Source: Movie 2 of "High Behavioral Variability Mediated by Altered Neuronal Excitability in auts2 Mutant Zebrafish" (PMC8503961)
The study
The authors made a zebrafish line with a mutation in auts2a, a gene related to human AUTS2, and compared wild-type and mutant larvae in escape behaviour and in the activity of the Mauthner neurons, a pair of large hindbrain cells that drive fast escapes.

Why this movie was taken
It is the wild-type example from the calcium imaging experiments. A live larva (6-8 days old) is held in agarose. One Mauthner neuron was filled from the spinal cord with the calcium indicator OGB-1 dextran (brighter when calcium rises) and imaged with an EMCCD camera and a 60x water-immersion objective. An electric shock (40 µA, 1 ms in the methods) is given at the otic vesicle (the ear); its time is not marked in the frames seen. Single panel labelled "Wild type", in false colour with a colour bar (no numbers; presumably blue low, red to white high). Printed clock 0 to 4 sec over 200 frames; imaging was at 35-51 frames per second. No scale bar.

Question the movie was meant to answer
Does the fluorescence of the labelled neuron change during the recording, and if so when, where and by how much?

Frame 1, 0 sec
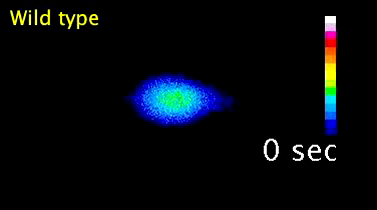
The labelled cell is a Mauthner neuron, one of a pair of giant hindbrain neurons that trigger the fast escape. In fish generally, hair cells of the ear excite the eighth-nerve fibres, which synapse on the Mauthner cell's lateral dendrite. If that input outweighs inhibition and reaches threshold, the cell usually fires a single spike. Its axon crosses the midline and runs down the spinal cord, exciting motor neurons that bend the body away from the stimulus. The dye was loaded through that spinal axon and travelled back to the soma. A shock at the ear should recruit this pathway, and a spike would open voltage-gated calcium channels, so OGB-1 would brighten abruptly and then dim over a longer time as calcium is buffered and pumped out. The experiment asks whether the neuron makes that response.

At 0 sec the neuron is probably at rest: its signal is in the lower to middle part of the scale, leaving ample room to rise. OGB-1 glows appreciably at resting calcium, so the soma is visible without firing. Its brighter centre probably reflects greater cell thickness rather than locally high calcium. The soma tapers at one end into a faint process, perhaps the base of a dendrite or the axon. One frame cannot establish a stable baseline.

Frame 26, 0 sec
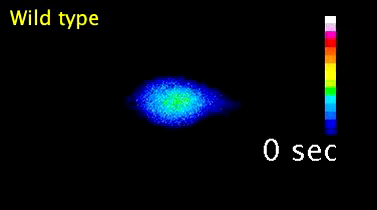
The Mauthner neuron stays at rest through this first half second or so, with no sign of a spike. OGB-1 in the soma holds the same lower-to-middle level, and its centre only flickers from frame to frame with no sustained rise. This supplies the stable baseline that a single frame could not.

Steady signal means that calcium leaking into the soma is probably balanced by pumps and exchangers. It also fits what is known of this cell in other work: a low input resistance and strong inhibition keep it silent until a strong, synchronous input arrives. A spike should leave a calcium rise outlasting several frames at this imaging rate, so one is unlikely to have been missed. The shock has probably not yet been given, though weak input below threshold could go undetected.

By the end the soma has shifted slightly without brightening, perhaps from slight movement of the larva; this is not evidence of firing.

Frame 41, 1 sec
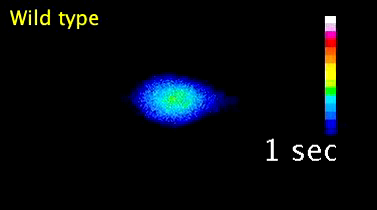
The Mauthner neuron is still at rest as the clock reaches 1 sec: OGB-1 in the soma stays at its lower-to-middle level, and the few brighter points at its centre in the latest frame are no larger than the earlier flicker. The tapering process stays dim too, so there is no sign of calcium entering there ahead of the soma.

The baseline now covers about a second without a rise. Across that second the soma as a whole dims by only about 3%, so bleaching or focus drift is slight, and a much larger fall after any later rise would mostly reflect calcium clearance. The silence suits a neuron that, in other work, is held back until strong, synchronous input arrives. The shock has probably not come yet. In the authors' mutant recording, where the shock fails to fire the cell, the soma still lurches by more than half its height between two frames; this soma has barely moved, so an unnoticed failed shock is unlikely.

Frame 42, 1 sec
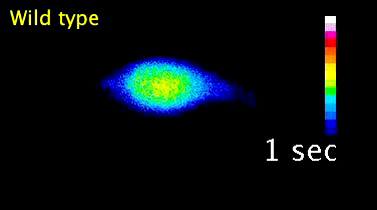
The Mauthner neuron has probably just fired: within one frame, about 0.025 s, OGB-1 brightens across the whole soma, from about 35% to 45% of the scale at its centre and to twice the resting level or more near its margin. The likely cause is a shock given at about 1 sec, exciting eighth-nerve input, or the Mauthner cell directly, to threshold, so that the spike opens voltage-gated calcium channels. The outer half of the soma gains more than the thick centre, as expected if calcium enters through the surface membrane and has yet to reach the interior. The processes at both ends also brighten, consistent with entry there too.

The soma has also been displaced along and across its long axis, more than before. The larva may have twitched in the agarose, by an escape command or by the shock acting on other neurons or muscle. Movement blur could widen the margin, but it would not raise the centre. In the authors' mutant recording an even larger lurch comes at the same moment with no comparable brightening, so movement alone is a poor explanation for this rise and displacement is a poor sign that this cell fired.

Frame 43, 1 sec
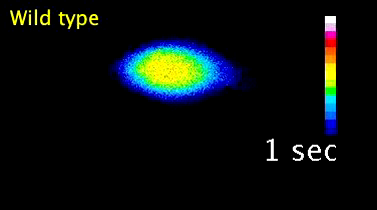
The Mauthner neuron extends its rise, so a calcium response remains the best reading: OGB-1 across most of the soma's interior now reaches the middle of the scale or just above, where before only a small central patch came near it. The soma looks almost evenly bright rather than sharply peaked, because its interior is rising after a large first gain at the margin. One spike could probably produce this continued climb, since calcium entering at the membrane of so large a cell needs time to spread inward; a second spike is possible, and OGB-1 cannot separate them here.

The soma has moved further, mostly across its long axis, so the larva is probably still being jerked against the agarose by muscle. That fits an escape command but does not prove one, since the shock could drive other neurons or muscle directly.

The tapering process fades at its far end, probably through tilt or focus, but its base brightens and so does the process at the blunter end. Calcium has therefore probably risen in the processes as well as in the soma.

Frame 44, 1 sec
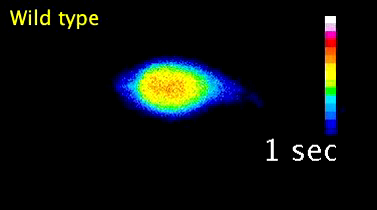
The Mauthner neuron's calcium signal is still climbing: OGB-1 in the middle of the soma has gone from just above the middle of the scale to a little over 60%, the highest level yet. The centre now gains about twice as much as the margin, whereas in the first step of the rise the margin gained more. This order, edge first and core later, supports calcium entering at the membrane and spreading into the deep cytoplasm, and perhaps the nucleus, over some tens of milliseconds after a spike of about one millisecond. In large snail neurons calcium likewise spreads inward from the membrane, more slowly (PMC1885971). Slow binding by the dye, release from internal stores or further spikes could add to the climb, but slow binding alone would not make the edge lead.

The soma has swung more than half of the way back toward where it rested, and the tapering process is visible farther out again, so the fading of its tip was probably tilt or focus. Brightness rising both on the way out and on the way back favours calcium over position. No decay is visible yet.

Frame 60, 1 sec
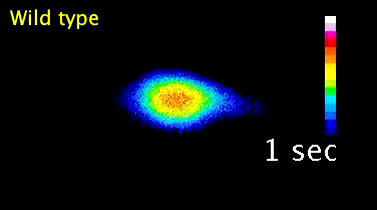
The Mauthner neuron's deep cytoplasm reaches its calcium peak while its margin is already clearing. OGB-1 at the soma's centre climbs to roughly 70% of the scale and stays near there for about a quarter of a second. Over the same time the outermost part of the soma slips steadily from a maximum at the start of the interval, so the signal summed over the soma peaks early, and the bright zone narrows. Calcium entering at the membrane is probably still spreading into the core, and perhaps the nucleus, while pumps and exchangers at the surface remove it from the rim. OGB-1 binds calcium tightly, so partial saturation could also flatten the peak at the centre. A change of focus could dim the margin, but would not readily raise the centre at the same time.

The soma drifts back toward its resting place and is then jolted again, first nearly 0.3 s after the rise began and twice more by the end. These later jolts come too long after the onset to be a direct effect of a 1 ms shock; the larva is probably swimming or struggling. The last frame is dimmer in every part of the soma as it is jolted, so that final drop is not secure evidence of clearance.

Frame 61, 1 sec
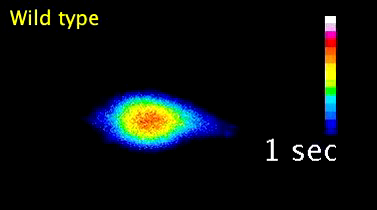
The Mauthner neuron keeps its calcium high in the core: OGB-1 at the soma's centre returns to nearly 70% of the scale, marginally above the previous frame and far above baseline, and the margin recovers slightly too. The dip at the end of the last interval was therefore probably movement, focus or flicker. The margin nevertheless remains below its own peak, so the slow clearance at the rim still stands while the core has yet to show a clear fall.

The soma has meanwhile shifted by about a third of its visible length, both along and across its long axis, farther in one frame than at the start of the response. The larva is probably swimming or struggling against the agarose, although these frames cannot show whether the Mauthner cell drove that movement. Because such a large displacement leaves the signal almost unchanged, calcium is a better explanation than position alone.

A plateau far longer than a spike fits slow extrusion from a large soma with little membrane for its volume. OGB-1 itself binds calcium and may prolong the signal, while store release or repeated firing remains possible.

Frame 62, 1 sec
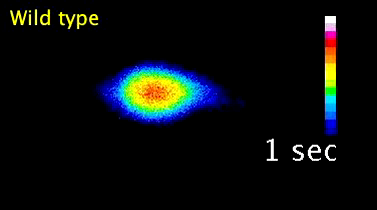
The Mauthner neuron's calcium stays high, with no measurable change over this one frame: OGB-1 at the soma's centre remains at nearly 70% of the scale, and its few brighter points are no more than flicker. The bright core is also about the same size. A step of about 0.025 s is too short to show a clearance that has been taking tenths of a second at the margin, so it neither supports nor weakens the idea that calcium leaves the rim before the core.

The soma has swung back by about a quarter of its visible length, mostly across its long axis, so the larva is probably still moving against the agarose. The tapering process has become fainter and patchy at its far end while the soma holds its level. This could be a slight tilt or change of focus, or calcium falling first in the thin process, where membrane is large relative to volume; so abrupt a change during movement makes the former more likely. Calcium persisting through another displacement again argues against position alone, but does not distinguish slow extrusion from continued entry or release.

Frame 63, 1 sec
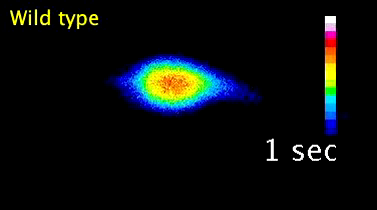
The Mauthner neuron's calcium is still high in its core. OGB-1 at the soma's centre remains just under 70% of the scale, with slightly fewer of the highest points than before. That could be the first trace of clearance at the core, but it is no larger than earlier flicker and comes with movement, so a fall there is not established.

The soma has shifted by roughly two-thirds of its own half-width, mostly along its long axis, so the larva is probably still moving in the agarose. The tapering process is again more continuous toward its far end while the soma is level or marginally dimmer. Its patchiness in the last frame was therefore probably tilt or focus, not a sudden loss of calcium from a thin process.

Calcium leaving the core this slowly fits a large soma with limited membrane for extrusion and a dye that itself buffers calcium, though continued entry or store release could also sustain the signal.

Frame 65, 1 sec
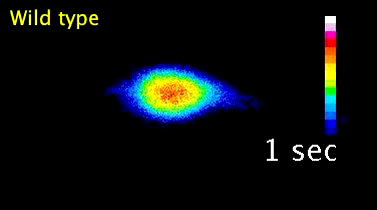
The Mauthner neuron's calcium is holding on its plateau: OGB-1 at the soma's centre stays near 70% of the scale, and the bright core keeps about the same extent. The slight loss of the highest points that I raised as a possible first trace of clearance has not continued, so it was probably flicker.

The soma moves almost purely across its long axis, by about a third of its half-width, and most of that shift comes early in the interval. The larva's movement may be slowing as muscle relaxes or the agarose resists it, but an interval of roughly 0.04 s is too short to tell. The processes at both ends remain faintly visible, with no sign that calcium is leaving them before the soma.

So little change over such a short time cannot separate slow extrusion from continued entry or store release. It does imply that any net calcium loss is slow compared with a few hundredths of a second.

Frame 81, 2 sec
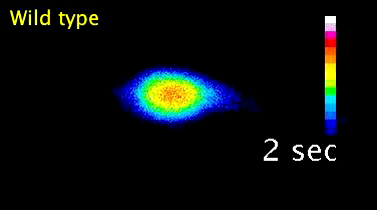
The Mauthner neuron is now clearing calcium from its core as well as its margin. Over about 0.4 s, OGB-1 at the soma's centre slips from nearly 70% of the scale to about 65%, mostly in the second half of the interval, while the margin falls throughout and proportionally more. The bright core shrinks, and both processes dim. One late frame partly rebounds at the centre, but the loss across the soma is well beyond flicker, and the signal remains far above baseline.

The soma stays almost still during this interval, so the dimming is hard to blame on displacement. Slow focus drift remains possible. Bleaching can explain only a small part, because the resting signal lost about 3% in a second whereas the whole soma now loses about 8% in 0.4 s.

A faster proportional loss at the margin and in the thin processes fits extrusion across the surface membrane, where there is more membrane for each unit of volume. The shallow fall in the core fits calcium still arriving from store release or late entry, or a dye that is near saturation there and reports a falling calcium level weakly. It does not show how many spikes loaded the cell.

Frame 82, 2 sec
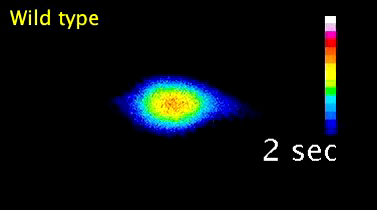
The Mauthner neuron probably continues its slow recovery from the calcium rise, although this step is partly movement. OGB-1 at the soma's centre slips slightly, to a little over 60% of the scale, and the bright core shrinks a little in both directions. The signal still stands far above rest, so most of the calcium added to the core has yet to be cleared.

The soma has been jolted across its long axis by about a third of its half-width after several tenths of a second of near stillness. This comes about 1 s after the response began, so it is probably a renewed twitch or swim rather than a direct effect of a 1 ms shock. The Mauthner neuron shows no fresh rise with it, so the twitch was probably driven by other neurons. The soma's outer margin is no narrower and looks somewhat softer while the core dims, as slight defocus would produce, so part of this loss may not be calcium. Its direction matches the decline seen while the soma was nearly still, which modestly favours gradual extrusion and uptake into stores.

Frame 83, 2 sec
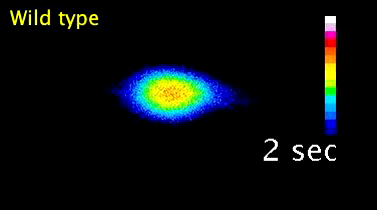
The Mauthner neuron still holds most of the calcium added to its core, and its slow recovery has barely advanced. OGB-1 at the soma's centre stays a little over 60% of the scale, within flicker of the previous frame. The bright core is slightly shorter toward the tapering process but keeps about the same width, too small and one-sided a change to count as clearance.

The soma has moved again, by over a third of its half-width and almost entirely across its long axis, returning close to where it was before the last jolt; the larva is probably relaxing or being pulled back by the agarose. A slight tilt during that movement could explain the core's shorter end and the slightly patchier far end of the process. Because the central signal survives another displacement, elevated calcium remains a better explanation than position. Extrusion and uptake into stores probably only slightly exceed any remaining entry or release in the core, and no new rise suggests another spike.

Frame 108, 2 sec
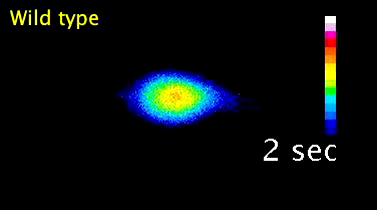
The Mauthner neuron is now more convincingly clearing calcium, and its margin again leads its core. Over about 0.6 s, OGB-1 at the soma's centre falls from a little over 60% of the scale to just under 60%, losing roughly a tenth of its remaining gain, while the margin and the base of the tapering process lose more than a quarter of theirs. The bright core contracts. A brief early brightening accompanies a small shift of the soma and fades within a few frames, so it is not good evidence for another spike.

For most of the interval the soma then stays almost still as the dimming continues, which makes movement a weaker explanation than before. Slow focus drift or some bleaching could still contribute.

Pumps and exchangers in the membrane, with uptake into stores, are probably now removing calcium faster than any entry or release adds it. Faster loss from the rim and the thin process is what their larger membrane for each unit of volume would produce, although both lie nearer the display's floor. The signal remains well above rest, so recovery is only partial, as expected if OGB-1 and the cell's own buffers hold calcium and release it slowly.

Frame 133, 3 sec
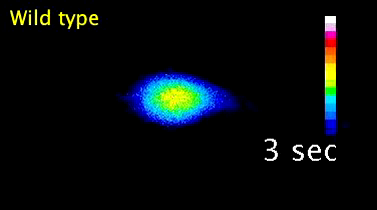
The Mauthner neuron keeps clearing calcium, and movement now explains little of the decline. Over about 0.6 s, OGB-1 at the soma's centre falls from just under 60% of the scale to just below half, and the bright core shrinks while the soma stays almost in place and its outer limit changes little. The fall is gradual, with small pauses no larger than flicker and no new rise to suggest another spike.

Pumps and exchangers, helped by uptake into stores, are probably outpacing any remaining entry or release. Over the whole soma the fall is about as fast as in the previous interval, but the centre now falls much faster than it did and is catching up with the margin. This fits the end of late calcium delivery to the interior, or a dye that was close to saturation in the core and is now following calcium more faithfully; these frames cannot tell them apart. The base of the tapering process dims as well. Slow focus drift or bleaching could add to the dimming. The signal is still above rest, so recovery is incomplete.

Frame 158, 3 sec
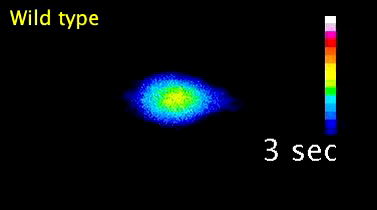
The Mauthner neuron continues to clear calcium, and the fall is slowing in step with how little is left. Over about 0.6 s, OGB-1 at the soma's centre slips from just below half of the scale to about 45%, and more of the visible loss comes early. The soma stays nearly in place with almost the same outer margin while its bright core shrinks, so movement explains little of the dimming.

Over the whole soma, about a quarter of the remaining gain is lost in this interval, a little less than the roughly 30% lost in the previous one. A nearly constant fraction is what pumps and exchangers would produce when extrusion scales with excess calcium, with a time constant of about 2 s. The dye and the cell's own buffers still release bound calcium and so lengthen it. In frog nerve terminals the slow release of calcium by OGB-1 accounts for its longer decay than a low-affinity dye's (PMC4285738). Slight focus drift or bleaching could contribute.

The core remains brighter than at rest, so recovery is incomplete. No renewed rise suggests another spike. The faint processes fluctuate near the display's floor and say little about their own clearance in this interval.

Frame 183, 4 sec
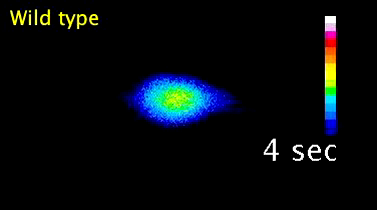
The Mauthner neuron is still clearing calcium, slowly, and is drawing nearer its resting level. Over about 0.6 s, OGB-1 at the soma's centre slips by only a point or two, to about 44% of the scale, and the bright core shrinks. The step between neighbouring moments is no larger than flicker, but the loss across the whole interval runs in one direction, and the soma barely moves or changes its outer margin.

The soma as a whole again loses about a quarter of its remaining gain, the same fraction as in the previous interval. This supports recovery that slows because less excess calcium is left for pumps and exchangers to remove, while OGB-1 and the cell's own buffers keep releasing what they hold. About a fifth of the peak gain remains. Bleaching or slow focus drift could account for part of so small a loss, so the remaining distance to rest is approximate. No new rise suggests another spike, and the faint processes still fluctuate too near the display's floor to show their own clearance.

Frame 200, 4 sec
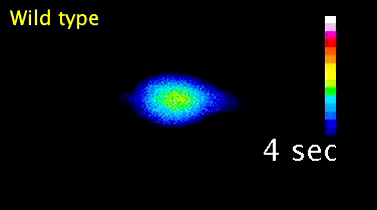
The Mauthner neuron is still losing calcium very slowly as the recording ends, and it has not returned to rest. Over roughly 0.4 s, OGB-1 at the soma's centre eases to about 42 or 43% of the scale, and the bright core is slightly smaller; between neighbouring frames the loss is no larger than flicker. The soma stays in place with the same outer margin.

The shallow tail fits the slowing recovery suggested earlier: pumps and exchangers have little excess calcium left to remove, and buffers release the remainder slowly. The soma lies almost exactly where it rested at the start, yet its centre is still well above the resting 35%, keeping about a fifth of the rise. Bleaching would lower the signal, so it cannot produce this gap; a small difference in focus could contribute to it.

Across the movie, this neuron made one large, long-lasting calcium response, with no second rise during the decay. That fits firing after the shock, but the slow signal cannot count spikes.

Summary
The Mauthner neuron integrates input from the ear and, in fish generally, triggers a fast escape with a single spike. Calcium entering with the spike brightens OGB-1, then pumps, exchangers and stores remove it.

Here the neuron rested for about the first second, with OGB-1 at the soma's centre steady at about 35% of the scale. Just after the clock turned to 1 sec, the soma lurched and the signal rose everywhere in it. The margin rose first and reached its peak within about 0.1 s; the centre followed and held near 70% for about a quarter of a second, while the margin was already falling. Calcium probably entered at the membrane and spread inward. It then cleared slowly: the centre was near 65% as the clock reached 2 sec, about half at 3 sec, about 44% at 4 sec and 42 to 43% at the end, with no second rise. The neuron probably fired after a shock at about 1 sec, although the movie marks no shock and cannot count spikes.

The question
Yes, the labelled neuron's fluorescence changes. It rises just after 1 sec, throughout the visible soma and the bases of its processes, to about twice the resting display level at the centre and more than twice over the whole soma. It loses half of its gain in about 1.6 s, and about a fifth remains at the end.

The movie answers this clearly for the presence, timing and place of a response, but only partly for size, because the scale has no numbers and its floor is unknown. The frames after 2 sec are a good control for movement: the soma is back close to its starting position, yet still much brighter. The authors' mutant recording is a better one: that soma lurches at the same moment and farther, but its centre rises by only about 6% and its whole signal by about 16%. One cell of each genotype cannot show what auts2a does.

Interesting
1. The margin leads the centre both up and down. At the same central level, the rim is brighter during the rise than during the decay, and the rim and tapering process clear faster than the core (half of the gain in about 0.9 to 1.2 s, against about 1.6 s). Entry and extrusion at the surface, with diffusion to a slower core or nucleus, would explain this. My confidence in the order is high; confidence in the cause is moderate, because dye saturation in the core, the display's floor or focus could exaggerate it. Fast confocal line scans with a low-affinity dye would test it.

2. The calcium signal far outlasts a millisecond spike. After the plateau the whole soma decays with a time constant of about 2 s. Slow extrusion from a large soma and buffering by OGB-1 could explain this; store release or repeated firing could add to it. The time course is fairly certain, its cause is not. Paired electrophysiology, lower dye loads and store blockers would test it.

3. The first lurch is not evidence that this neuron fired, since the mutant soma lurches without a comparable rise; the shock may drive muscle or other neurons. Further jolts from about 0.3 s to 1 s after the onset occur only in the wild-type recording and are too late to be direct effects of a 1 ms shock. They may be swimming after an escape, or struggling. I am confident of the movements but not of their cause. Mauthner ablation with simultaneous tail recording would separate these.

